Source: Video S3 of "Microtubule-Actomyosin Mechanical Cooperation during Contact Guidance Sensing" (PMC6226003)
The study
The authors make soft and stiff substrates carrying aligned collagen cues (flat nanolines, single microlines or nanogrooves) and ask how stiffness and the cytoskeleton affect how cancer cells spread and orient on them.

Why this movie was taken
It is part of the basic description of human breast carcinoma cells (MDA-MB-231) on dense, flat type I collagen nanolines printed on a stiff (50 kPa) polyacrylamide gel, most likely without an inhibitor. The file has no descriptive caption, so stiffness and treatment are inferred. Left panel: the line pattern, running vertically, apparently the fluorescent tag on the printed anti-collagen antibody. Right panel: the cells in transmitted light with a relief look (apparently DIC), with no fluorescent marker; it appears to be the same field. The printed clock runs from 00:00:00 to at least 00:59:00, about 1 min per frame. Scale bar 50 µm.

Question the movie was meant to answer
How do cells change shape over the first hour on this substrate, and how does their shape relate to the line direction?

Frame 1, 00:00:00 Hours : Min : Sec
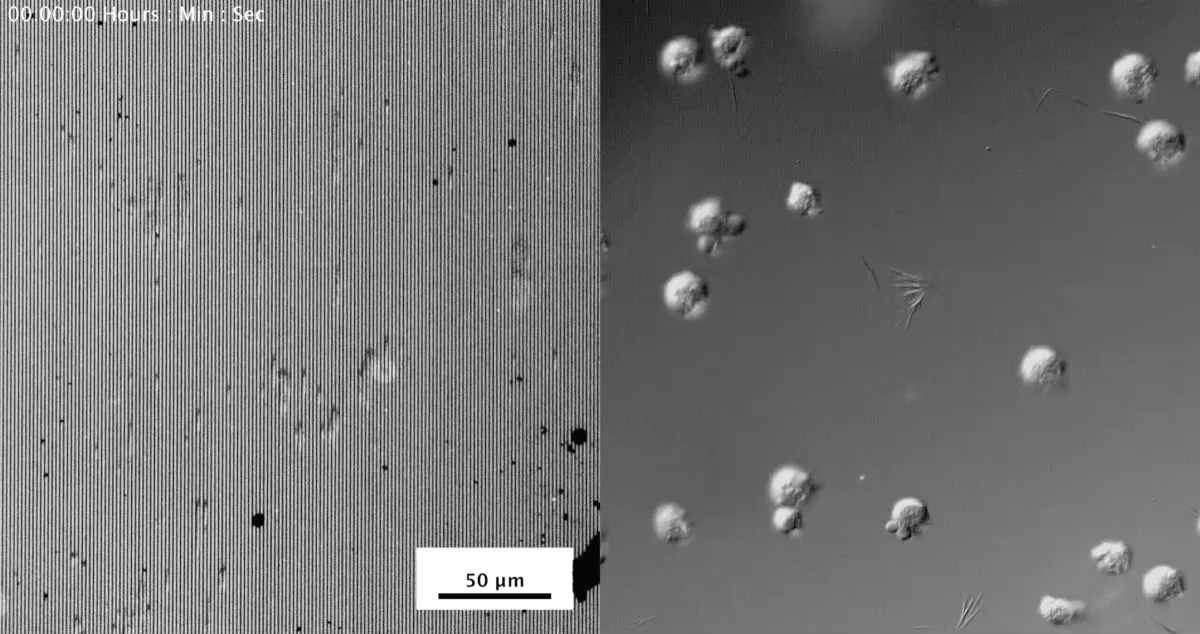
MDA-MB-231 cells, a mesenchymal, invasive breast carcinoma line, have just met a surface where their adhesive ligand comes as parallel collagen I lines about 1.7 µm apart, so a rounded cell spans some ten lines. The gel is probably the stiff 50 kPa one, and nothing printed says whether a drug is present. From other work, such cells bind collagen mainly through β1 integrins, notably α2β1. Bound integrins cluster and link through talin and vinculin to actin, Arp2/3-driven protrusion widens the contact, and myosin II pulls on it. A stiff gel resists that pull, so adhesions can mature. Because the lines are flat, any directional cue should come from where integrins can bind, not from relief. The movie asks whether protrusions and adhesions confined to these lines turn a round cell into one elongated along them, and how soon.

At time zero the cells are unspread: nearly all are compact and rounded, roughly 15–20 µm across, with no flat lamella and no shared long axis, although the lines beneath run uniformly in one direction. Several carry rounded knobs, including one with two large lobes; these are probably blebs, where cortical pressure pushes out membrane, though small attached neighbours or fragments could look similar. Cortical tension thus seems to dominate shape, and guidance is not yet visible. Early integrin contacts may already exist, but without an adhesion marker they cannot be seen.

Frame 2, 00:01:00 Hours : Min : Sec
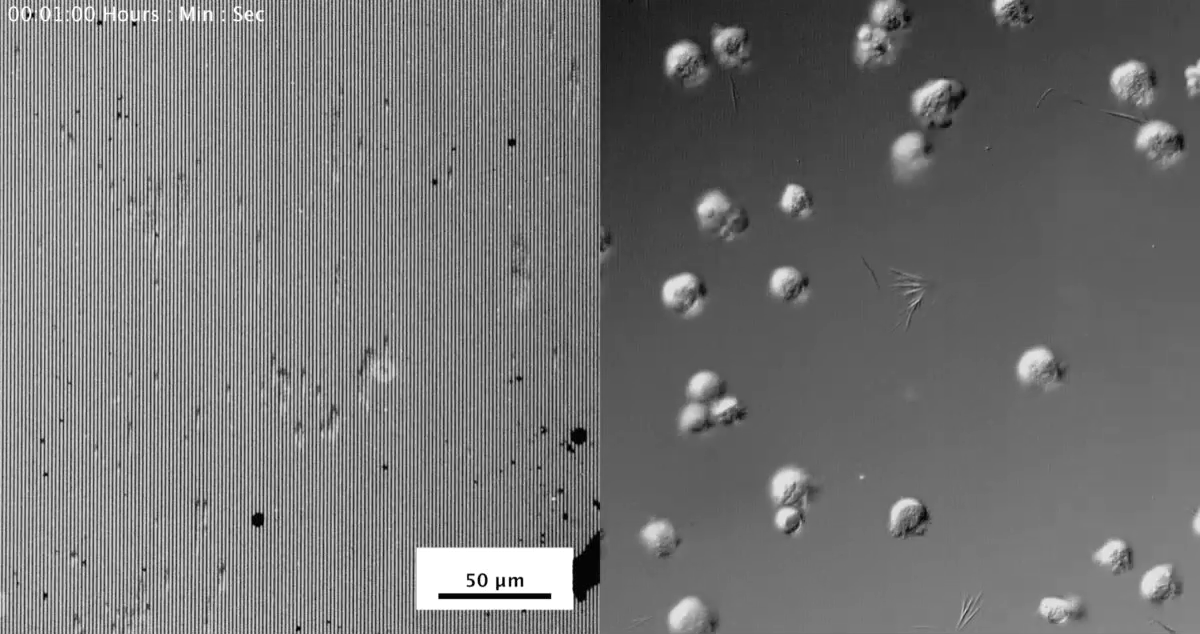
The population is still being seeded: suspended MDA-MB-231 cells are settling under gravity, so attachment will not be synchronous. About nine cells absent a minute ago now lie in the field, including a cluster of three and a single cell near the middle. One newcomer is blurred, probably because it still sits above the focal plane. Shape at a given clock time will therefore mix cells with different contact ages.

Cells already present mostly hold position within a few micrometres, consistent with early tethering, though resting cells in still medium could look the same. A few shift further, so their hold is probably weak.

The two-lobed cell has rearranged its knobs to one side, and a cell lower in the field has largely lost its side knob. Blebs typically expand and retract over about a minute as actomyosin rebuilds beneath the membrane, which favours blebbing, although a loosely held cell could also have rolled. No cell shows a flat lamella or elongation along the lines yet.

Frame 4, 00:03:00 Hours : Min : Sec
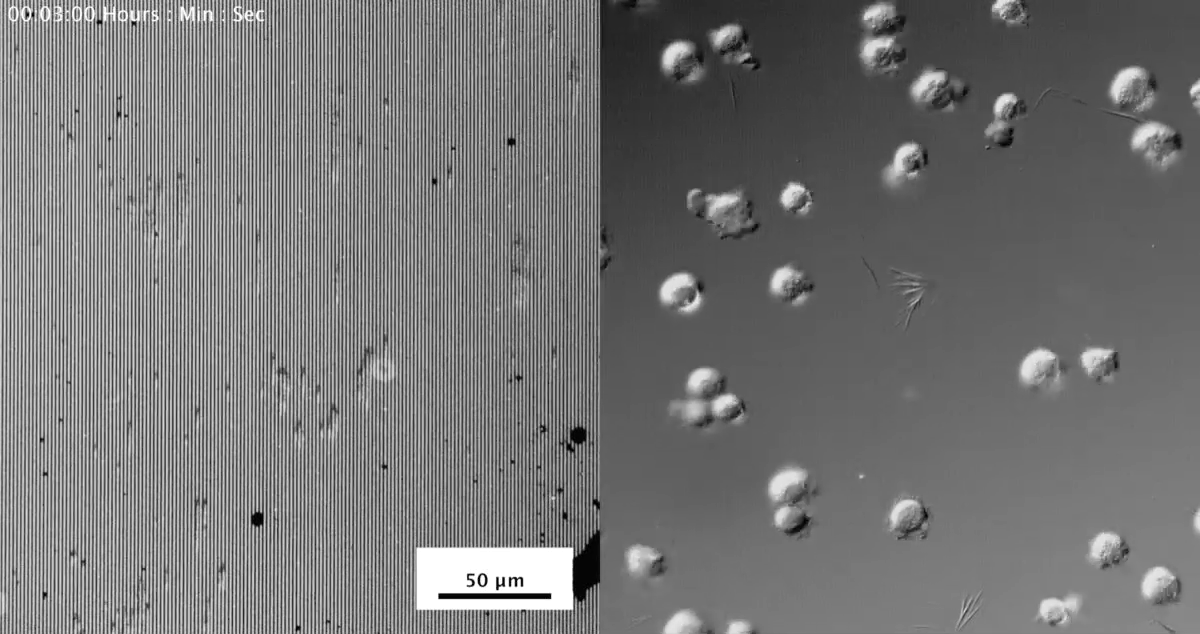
Cells are still landing and their surfaces are still blebbing; guided spreading has not begun. One cell reaches the surface beside the isolated cell by 2 min, and a two-lobed body, either a touching pair or one cell with a large bleb, appears in the upper middle by 3 min. The blurred newcomer has sharpened, supporting settling, though a blurred body remains against it, probably a second cell or large lobe still above the focal plane.

Adhesion remains uneven. A cell near the lower left shifts about 12 µm in 2 min, too fast for typical crawling of this line, so it is probably drifting on weak contacts; one member of the three-cell cluster also shifts and blurs. Most others hold position.

One cell in the upper left turns ragged and wider by 2 min and keeps a rounded side lobe at 3 min. Vigorous blebbing is likeliest, but early spreading or an attached fragment is possible. Its lobe points across the collagen lines, so this shape change gives no sign of guidance.

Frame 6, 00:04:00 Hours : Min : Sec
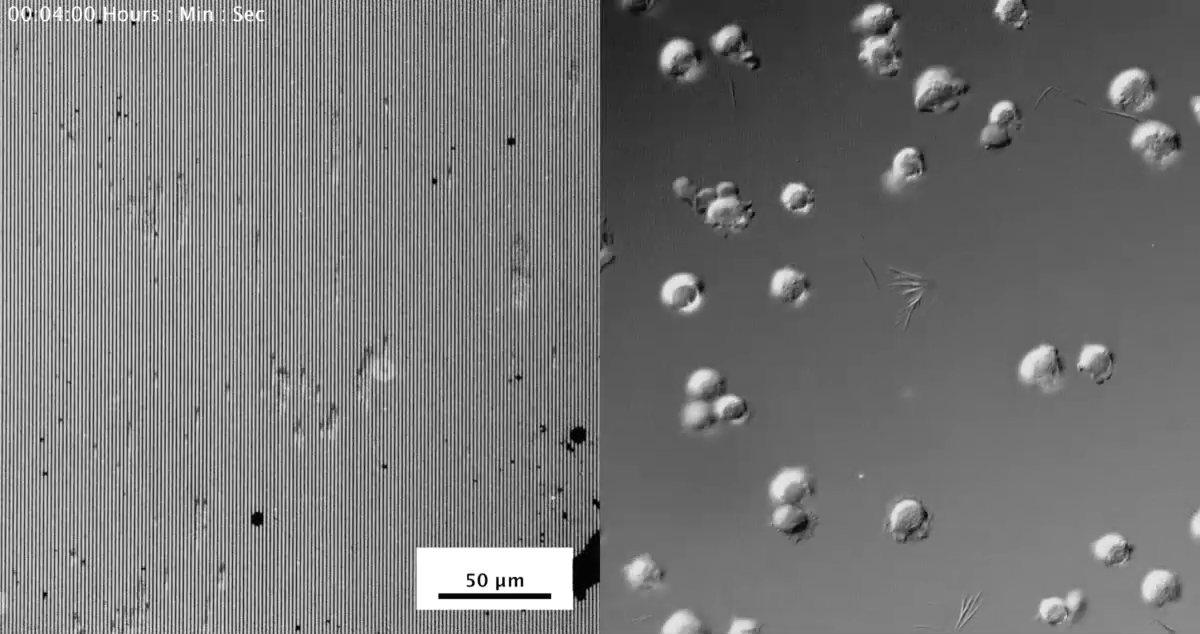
Cortical contractility still governs shape: the cells keep remodelling their surfaces by what looks like blebbing, without widening their contact with the collagen. The ragged upper-left cell has resolved within a minute into a compact body with several smooth, rounded knobs, some trailing away in a short chain. This weakens the early-spreading reading from 3 min, since a growing lamella should stay thin and broad. Pressure-driven blebs, probably where membrane has come off the actomyosin cortex, fit better, though the farthest knob could be an attached fragment. A nearby large cell in the upper middle has lost much of its separate side lobe and become a broader dome, consistent with bleb retraction or rolling.

Settling continues: the blurred member of the three-cell cluster has sharpened. The lower-left cell slides about another 5 µm, so its adhesion still seems weak. Knobs point in various directions and no cell elongates along the lines, so guidance remains undetected.

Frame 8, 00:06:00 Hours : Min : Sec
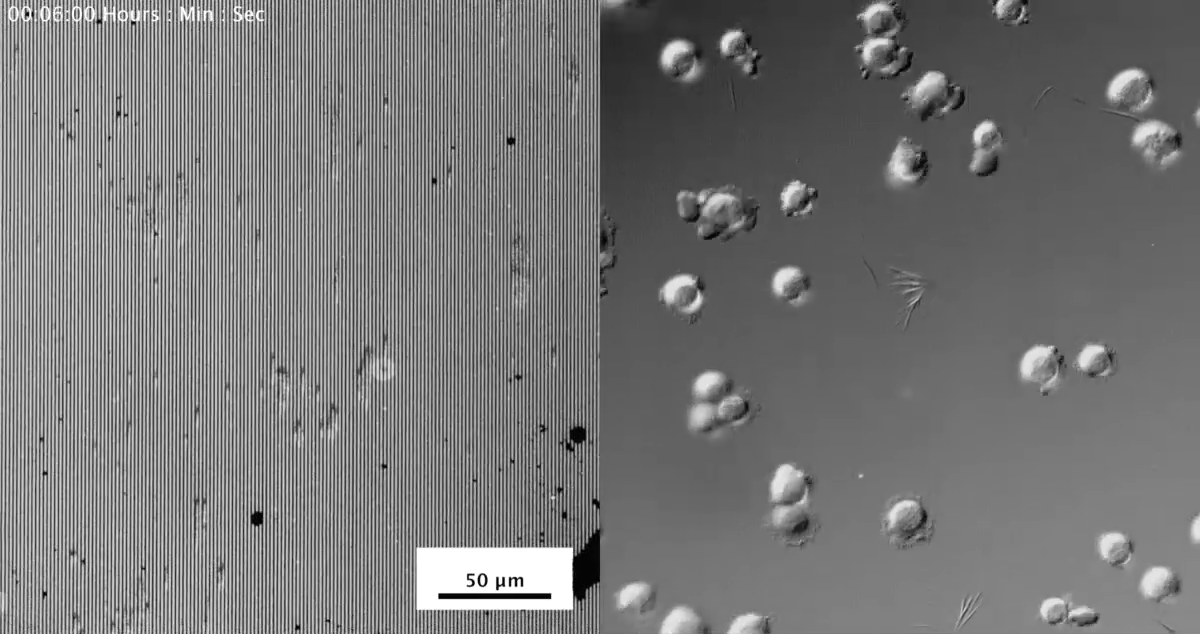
The first cells are probably starting to enlarge their contact with the collagen. The isolated lower-middle cell, which had a partial ragged edge at 4 min, now has a low, granular fringe most of the way round, and the lower cell of the neighbouring pair has a similar margin. Integrin engagement, probably with Arp2/3-driven protrusion or short filopodia, would produce such a rim, though many small basal blebs could look alike. The fringe shows no clear bias along the lines, so initial spreading seems roughly isotropic.

Blebbing continues elsewhere. The upper-left cell's trailing chain of knobs gathers into a broad, lobed mass by 5 min, and lobes separate again at 6 min. This favours connected, pressure-driven lobes, though an attached fragment remains possible. The blurred body against an upper-middle cell moves in close at 5 min but still shows as a soft bulge at 6 min, so it is probably a second cell or lobe held above the focal plane rather than one that has left; the cell beneath it becomes larger and ragged-edged.

Adhesion stays uneven: the two-lobed cell or pair at upper right shifts roughly 10 µm while turning, probably on weak tethers.

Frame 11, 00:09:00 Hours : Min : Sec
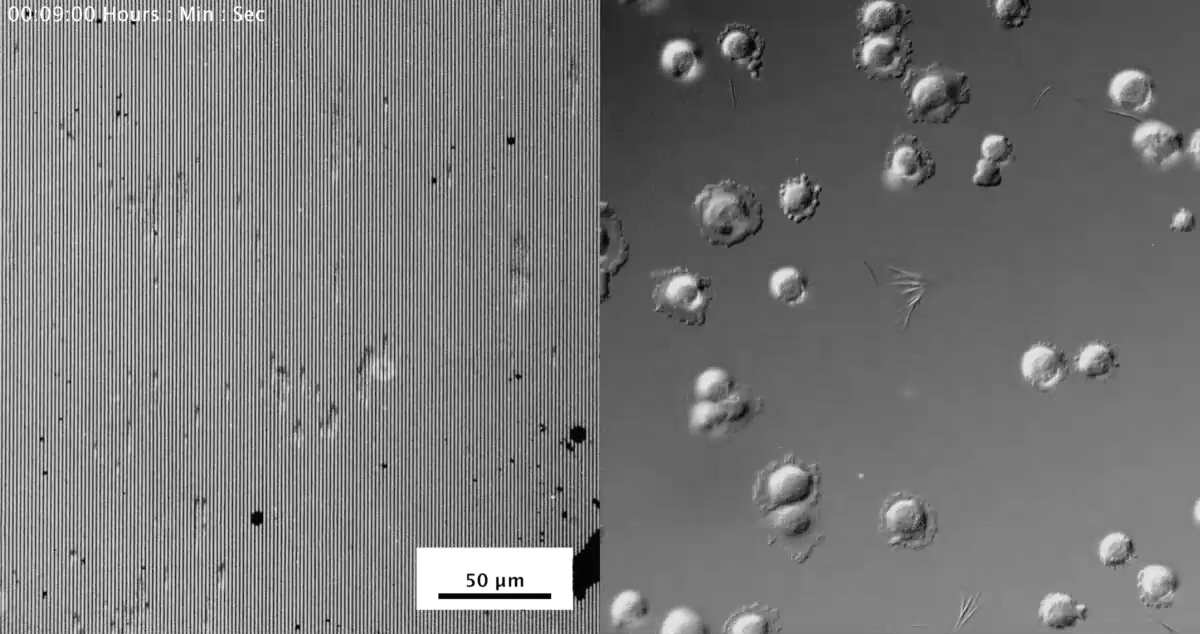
Several cells have shifted from blebbing to spreading, each converting a rounded body into a dome with a thin adherent skirt. The upper-left cell shows it best: its lobes gather against the body by 7 min, and by 8 min a scalloped margin surrounds it, about 30 µm across. This further weakens the attached-fragment reading and suggests that lobe membrane is reused for spreading. Integrin binding probably now supports actin-driven protrusion, although small basal blebs could also contribute to the scalloped edge.

Similar fringes grow around the cell below it, the lower-left pair and several upper-middle cells, strengthening the spreading interpretation from 6 min. The isolated lower-middle cell widens only slightly. Most skirts remain roughly circular; the pair's downward extension follows the lines, but its neighbour blocks the opposite side, so it is weak evidence for guidance.

Timing stays uneven: some cells are still smooth and round, and a small cell enters from the right edge by 9 min.

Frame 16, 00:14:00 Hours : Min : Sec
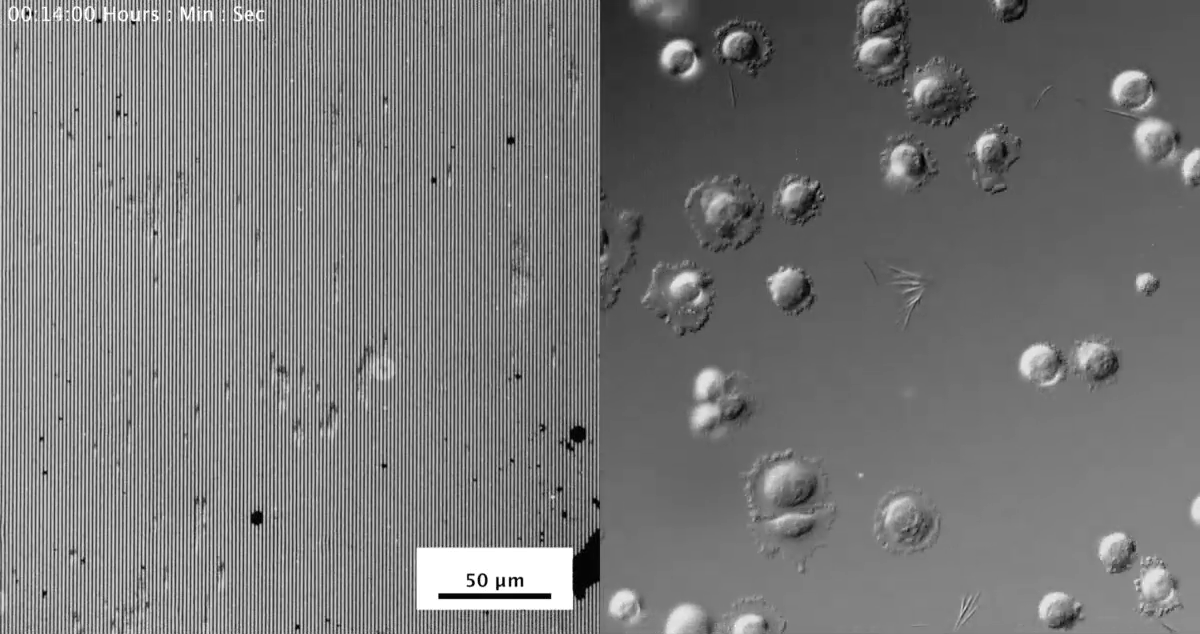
Spreading is overtaking blebbing in more of the MDA-MB-231 cells, and one cell in the upper middle makes the switch within about 4 minutes. At 9–10 min its lobes lie below and to one side; by 11 min a lobe sticks out sideways, and at 12 min knobs surround the body. By 13–14 min these give way to a thin, ragged skirt. Such rapid reorganisation fits blebs more than an attached neighbour, with integrin-supported actin protrusion probably now stabilising the edge and drawing on the bleb membrane.

That cell ends longer along the collagen lines, roughly 30 by 20 µm, but one minute of elongation in an irregular margin is only a hint of guidance. Most skirts stay near-circular, including the upper-left cell's, which widens only slightly. The lower-left pair spreads further while keeping a straight boundary between its cells.

Contact age remains mixed: a smooth cell left of centre roughens from 11 min, several others stay round, and the small cell from the right drifts about 30 µm, evidently not firmly attached.

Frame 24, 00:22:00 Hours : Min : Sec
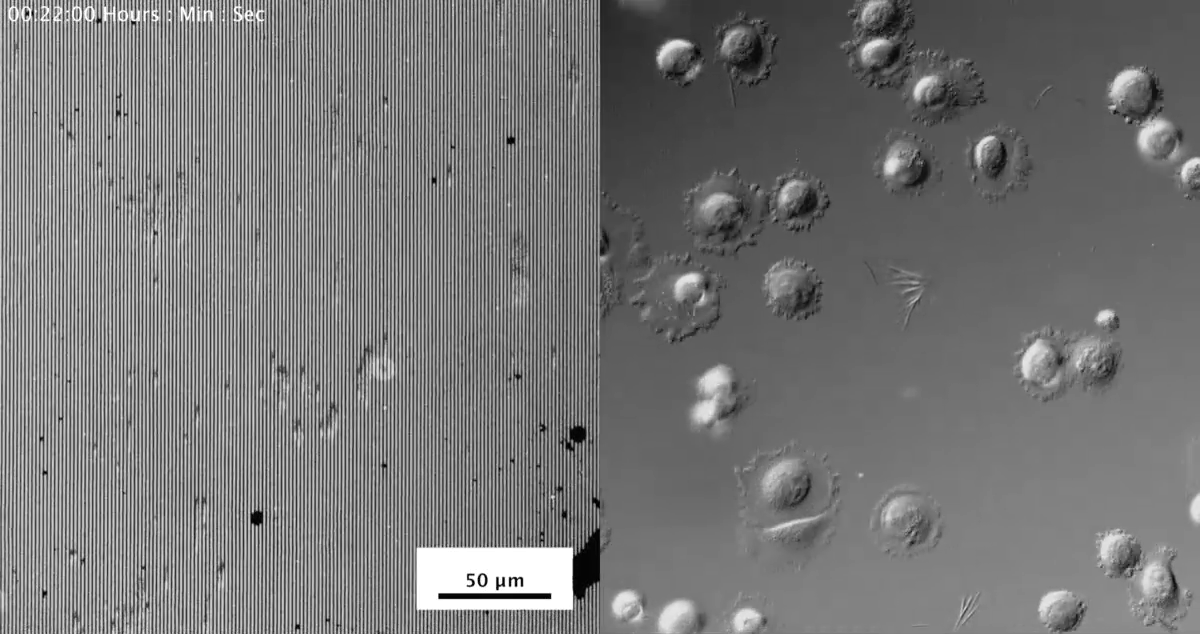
Integrin-supported spreading is recruiting the late attachers, and most margins still show no lasting preference for the collagen lines. The upper-middle cell that hinted at guidance at 14 min pushes a tongue along the lines by 15 min and holds it for several minutes. By 21–22 min the tongue has merged into a broad skirt, about 28 by 34 µm, so the line-aligned protrusion was transient, probably because the edge filled in from the sides. Its body, however, is now an oval lying along the lines, about 19 by 14 µm. Its upper-left neighbour extends its skirt mainly across the lines. Flat, closely spaced lines probably let early protrusions bridge the gaps before contractile tension can polarise the cell.

One cell at the lower right departs from this pattern: by 20–22 min its fringe draws into a taper pointing along the lines, with a wider skirt behind. A neighbour beside it could contribute.

The cell left of centre loses its knobs by 18 min and flattens into a ringed dome. The upper-right cell and the left cell of the right-hand pair, both smooth at 14 min, gain scalloped fringes. The lower-left pair widens across the lines.

The drifting small cell stops near the right-hand pair by about 18 min, probably caught by cell or collagen contact.

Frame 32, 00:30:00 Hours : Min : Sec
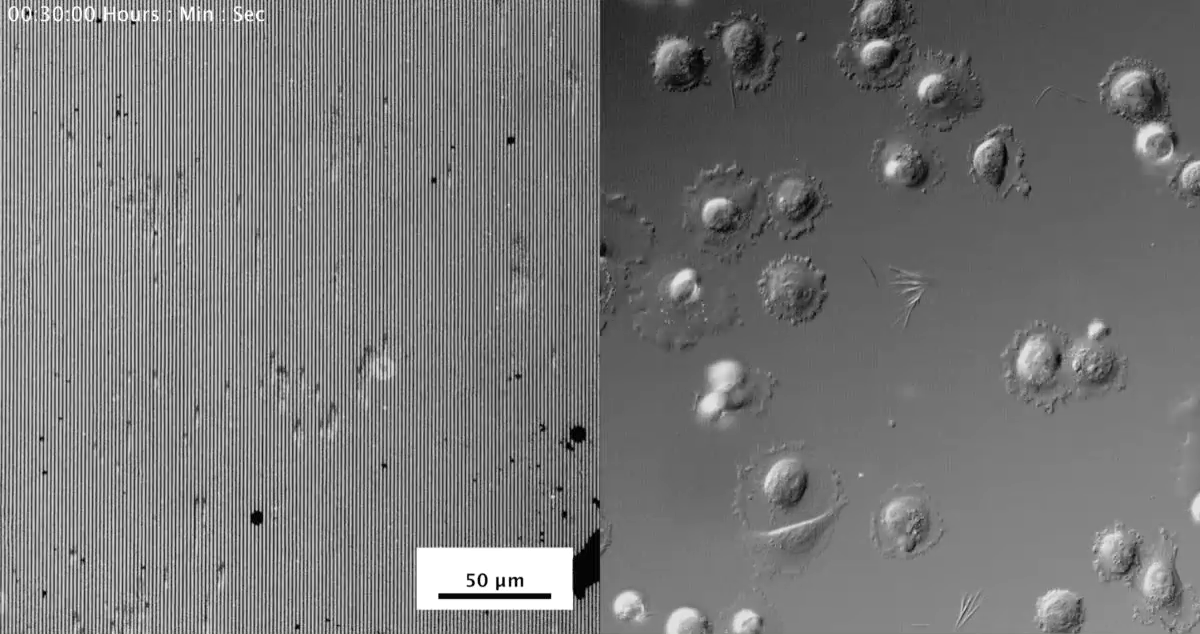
Symmetric spreading still dominates, but a second MDA-MB-231 cell is now losing its round outline. The upper-middle cell, whose skirt had just broadened, sends a lobe sideways across the lines around 24–26 min. By 29–30 min its margin is indented, the body tapers along the lines, and a ragged lobe remains at its lower right. Protrusion has probably become local while actomyosin pulls in poorly anchored edge. The lower-right cell keeps its line-directed taper, which now carries fine strands running along the lines. Two cells reopen the possibility of guidance without showing a common response.

The cell left of centre grows evenly, from about 26 to 31 µm across. The broad upper-left cell shrinks its dome to a small, smooth body by about 25 min within a wide skirt, probably because cytoplasm and membrane are redistributed into the lamella.

The lowest upper-left cell, smooth at 22 min, gains a fringe by 29–30 min. The cluster below left of centre extends a skirt across the lines. In the lower-left pair, the lower cell's straight upper edge bows downward as that cell stretches into a crescent, suggesting the cells' mutual push or tension has become unequal.

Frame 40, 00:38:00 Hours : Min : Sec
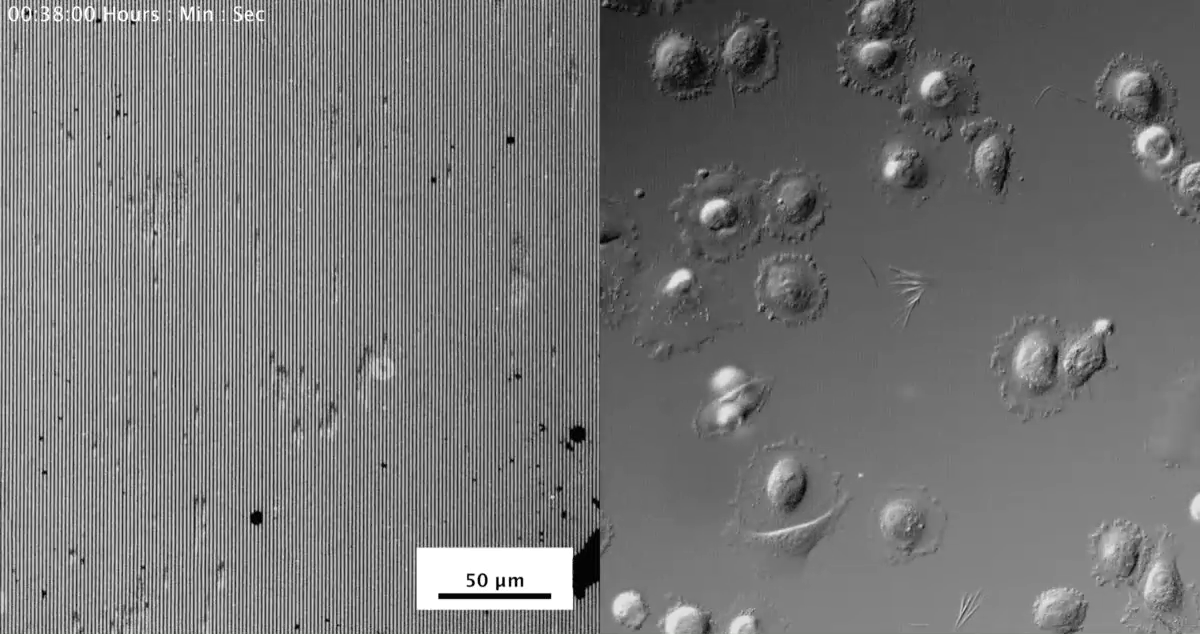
Most MDA-MB-231 cells still hold rounded skirts, but the upper-middle cell that began to taper at 30 min has kept its axis. Its trailing lower-right lobe folds in along the body by 33 min and is gone by about 36 min, leaving a compact body longer along the collagen lines than across them through 38 min. Actomyosin has probably retracted weakly anchored edge while line-aligned attachments held. The lower-right cell's taper also persists. In the lower-left pair, the upper cell's body narrows inside its round skirt into an oval lying along the lines, about 23 by 17 µm. These cases strengthen the argument for guidance, although by 37–38 min new ragged lobes bud at the upper-middle cell's upper end, toward a neighbour that also protrudes, so polarity is not settled.

Contraction is not always aligned: the right cell of the right-hand pair loses much of its fringe and becomes a slanted body pointing at the small attached cell, while its partner's skirt widens slightly. In the cluster below left of centre, a sharp curved ridge appears from about 35 min, probably where spreading cells press together, within an oblique skirt. The round cell left of centre barely grows, suggesting its spreading has slowed.

